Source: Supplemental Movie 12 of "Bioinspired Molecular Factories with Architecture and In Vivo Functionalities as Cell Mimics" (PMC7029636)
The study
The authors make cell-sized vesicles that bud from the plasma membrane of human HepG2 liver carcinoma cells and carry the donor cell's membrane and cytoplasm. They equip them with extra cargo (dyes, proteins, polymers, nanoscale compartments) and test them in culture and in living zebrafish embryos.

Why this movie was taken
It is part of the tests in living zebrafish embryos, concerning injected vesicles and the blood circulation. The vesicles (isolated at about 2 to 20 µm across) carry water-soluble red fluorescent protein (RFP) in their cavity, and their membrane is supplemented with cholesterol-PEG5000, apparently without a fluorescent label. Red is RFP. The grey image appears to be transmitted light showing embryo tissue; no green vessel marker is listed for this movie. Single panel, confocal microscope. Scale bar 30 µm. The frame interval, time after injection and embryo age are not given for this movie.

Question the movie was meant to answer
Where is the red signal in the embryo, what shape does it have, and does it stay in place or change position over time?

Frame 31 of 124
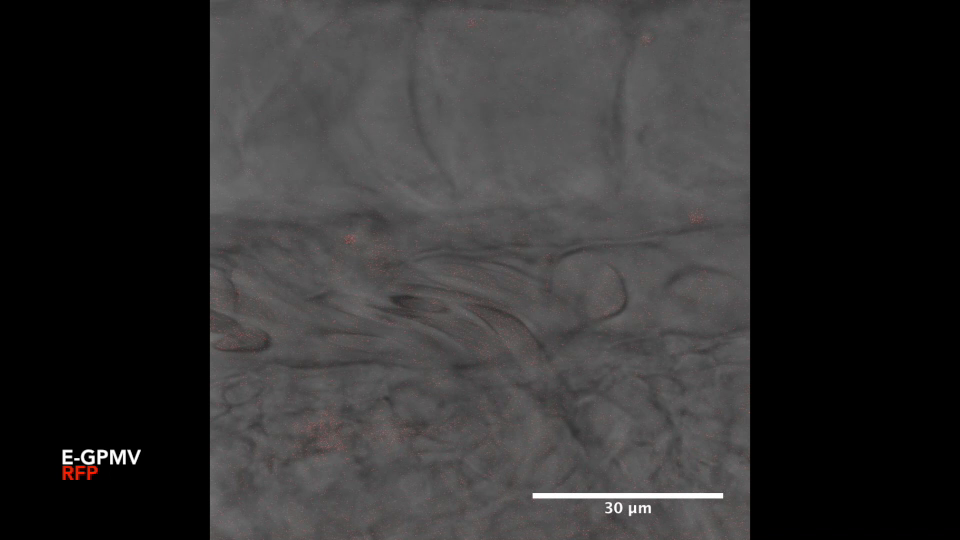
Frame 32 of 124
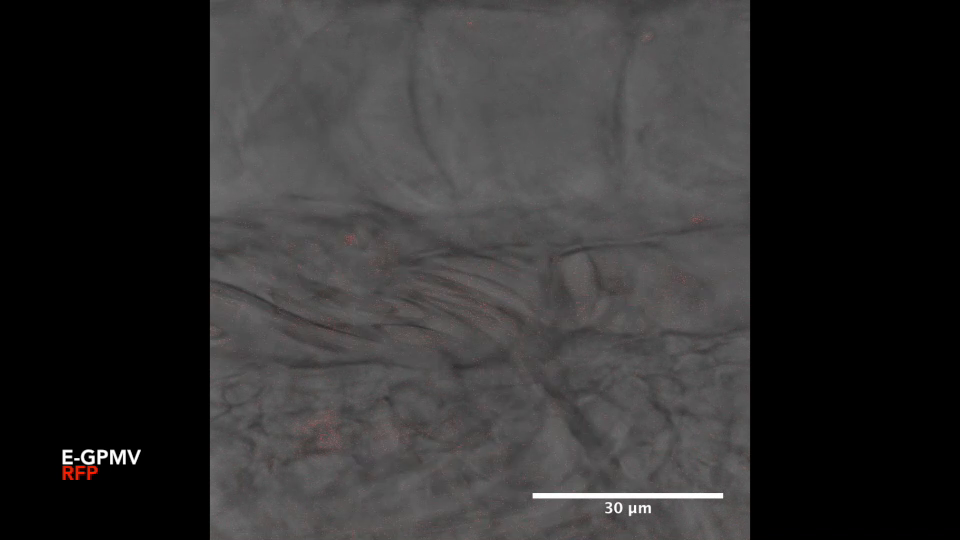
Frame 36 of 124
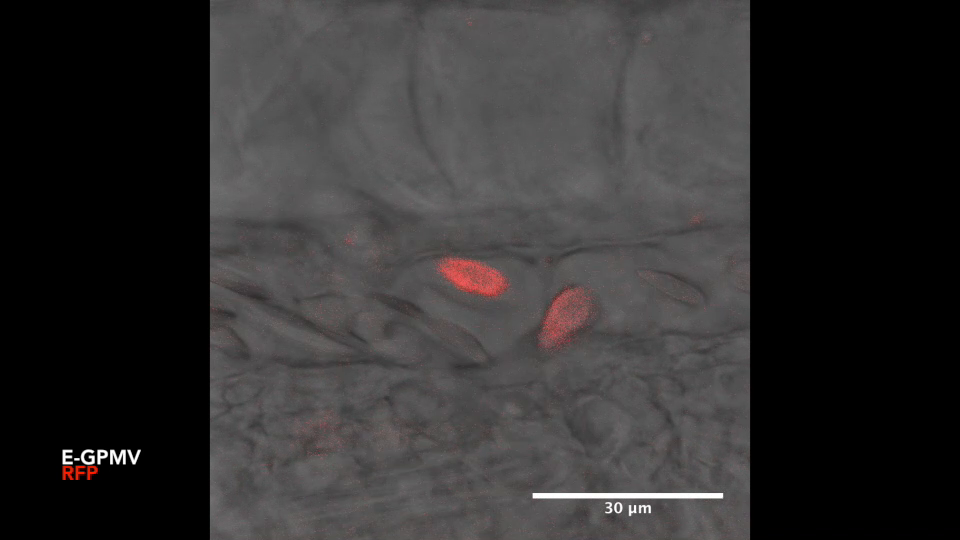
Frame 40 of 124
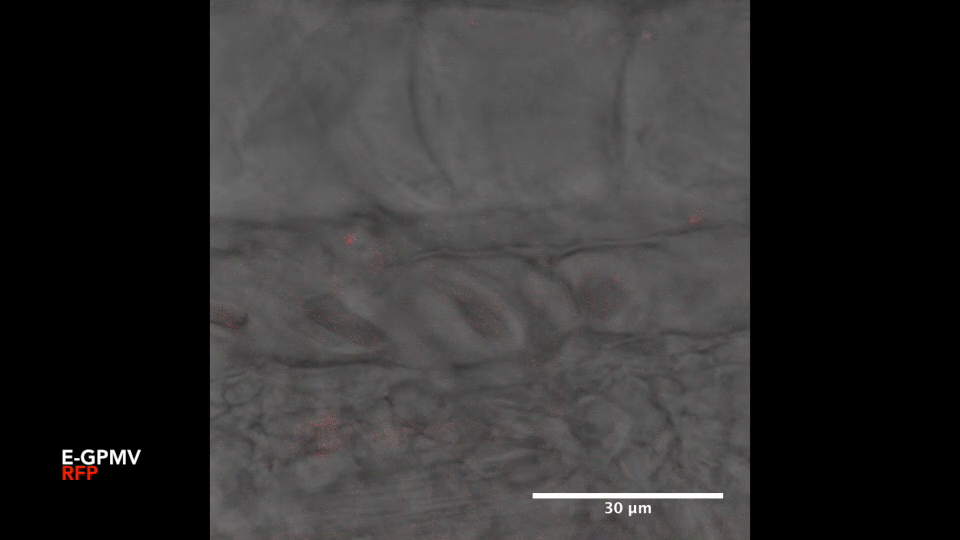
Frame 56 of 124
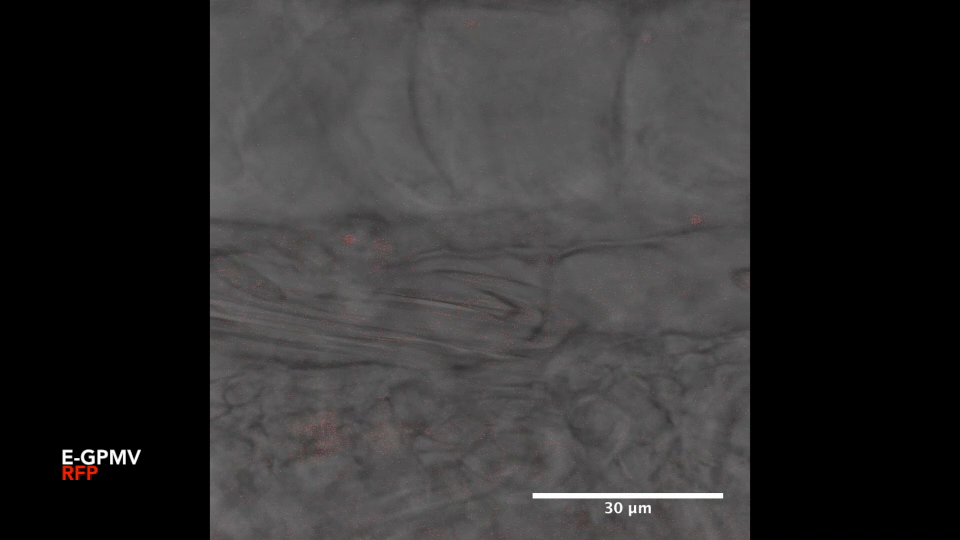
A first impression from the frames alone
The two strongly RFP-filled bodies have erythrocyte-like outlines instead of round vesicle outlines. Seen: two bodies about 10–13 µm long and 5–7 µm wide carry signal throughout, far above nearby blood cells. Their long axes tilt in different directions, and the brighter one may be slightly dimmer in its centre than at its edge. Known: vesicles at rest are round, zebrafish erythrocytes are flattened nucleated ovals, and a line scan slants moving objects according to their velocity. Inference: one common scan shear does not easily give two opposite tilts, so the shapes may be real or the bodies moved differently. They could be vesicles deformed by flow, which would make them soft blood-cell mimics. They could also be blood cells or circulating leukocytes that acquired RFP; a dim centre would hint at a nucleus excluding the protein.

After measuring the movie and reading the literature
Red bodies in fish blood: vesicles or cells?
In one scan of a zebrafish embryo, the two red objects published as circulating vesicles are ovals as long as a neighbouring blood cell instead of round, and the image cannot tell stretched or scan-slanted vesicles from red blood-borne cells.

First, what could not be tested: there is no nuclear dye, vesicle membrane label, blood-cell reporter, uninjected embryo or fast imaging. The identity of the red bodies is therefore open.

What is seen comes from one scan. Frames 36-39 are a single held image, and both bright bodies occur only there, in 1 of 30 distinct images. Both of the two are oval, 11.4 x 5.1 and 11.0 x 6.2 um. A neighbouring erythrocyte is as long but narrower, 11.2 x 3.1 um, and 12-27 times dimmer.

The suspected dim centre is present in one of two bodies. In the brighter body the core is 0.82 of the surrounding belt, without clipping and independent of threshold. My earlier p=0.0005 did not survive checking. Corrected tests range from p=0.0002 to 0.085 with block size, and a conservative correlated-noise test gives about 0.04. The second body has no centred dip at any setting.

Three further results count against reading that dip as a nucleus. An unlabelled erythrocyte shows none. Cytosolic RFP in the donor cell of Fig. S8 shows no obvious nuclear hole. A soluble protein of this kind should enter nuclei (established knowledge). For the cell reading, isolated vesicles are round and evenly filled in Movie 8 and Fig. S8.

The tilts do not decide the matter. Moving features lean down-right in all 29 images left of the partition. Beside the partition some lean the other way: 3 of 24 coherent images in body 2's zone, frame 36 included, and 4 of 22 in the right chamber. Opposite velocities, as a rigid-sphere scan model would need (inference), are awkward but possible there.

I put injected vesicles, stretched or slanted, at about 45%; red zebrafish cells at 38%; donor cells at 8%; other at 9%. Any transfer of RFP to cells is an untested mechanism.

The source paper prints this very scan as Fig. 6B, calls the bodies circulating vesicles, and does not discuss their shape. The nearest independent paper opened, PMC5054008, describes nucleated, elliptical, deforming zebrafish erythrocytes without vesicles. What is left as new is modest: two measured oval outlines, one dim centre, and a reason for caution about what Fig. 6B shows. No other movie opened (0 of 4) shows RFP bodies in flow, so repetition is not testable. A nuclear dye plus a membrane label, imaged fast, would settle it.

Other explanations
(1) Circulating zebrafish cells carrying red signal, about 38%. For: length and oval outline (2 of 2); dim centre (1 of 2; conservative p about 0.04); inner paler zones in Fig. 6B, by eye. Against: body 2 has no centred dip; the one unlabelled erythrocyte tested shows no dip either (rim 5.10, core 5.54), so the nucleus test lacks a positive control; cytosolic RFP shows no obvious nuclear exclusion in the HepG2 cell of Fig. S8, so a nucleus need not look dim; both bodies are wider than that erythrocyte; 0 of 30 images show intermediate-brightness bodies; no known route loads an erythrocyte so strongly. Mechanism (fusion, uptake, plasmid) untested.
(2) Small HepG2 donor cells or fragments surviving the 100 g spin, about 8%. For: RFP-filled. Against: usually larger; same nuclear argument.
(3) Unusually autofluorescent or dying cells, or an imaging artefact, about 9%. Against: 2 of 2 measured erythrocytes are 12-27x dimmer; melanocytes in Fig. S20 are irregular and sit in a dark band. Seeing one body twice in one raster is unlikely because both occupy rows 288-299, but frame averaging is not excluded.

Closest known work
Nearest opened: PMC7029636 (source), which prints the same image (Fig. 6B) as circulating vesicles. Left as new: only the measured oval shape, one dim centre and the resulting doubt about identity. PMC5054008 (opened in passages): zebrafish caudal-plexus erythrocytes are nucleated, elliptical and deform in flow; same outline class, but no vesicles or RFP. PMC10954685 (opened in passages): review of red-cell-mimicking artificial cells, deformability and circulation; no such case seen. Not opened, abstract openings only: PMC1955438 (confocal laser-scanning velocimetry in zebrafish blood), PMC7615485 (polymersomes, macrophage association and circulation), PMC11666040 (tumour vesicles in zebrafish).

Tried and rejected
Withdrawn: block-permutation p=0.0005, which mixed in edge pixels and failed at 6 and 8 px blocks; replaced by a check. White-noise phantom (1-99% about 0.97-1.02) also rejects a uniform body 1 but ignores correlated noise, so it is not used as the main test. Opposite tilts as proof of real shape: rejected, as some other images lean down-left in the same zone. Dim centre from clipping or grey blending: rejected. Dim centre in body 2: not found. Nuclear dip in an unlabelled erythrocyte: not found. Ordinary erythrocyte autofluorescence: too weak. Tracking: impossible, one image. Micrometre values in a check: wrong scale. Movie 8 saturated or merged vesicles and scale bars excluded; Movie 14 aspect ratio unusable 3D render; Movie 11 mask aspect ratio 1.17 is measured on a thin ring, by eye rounded.

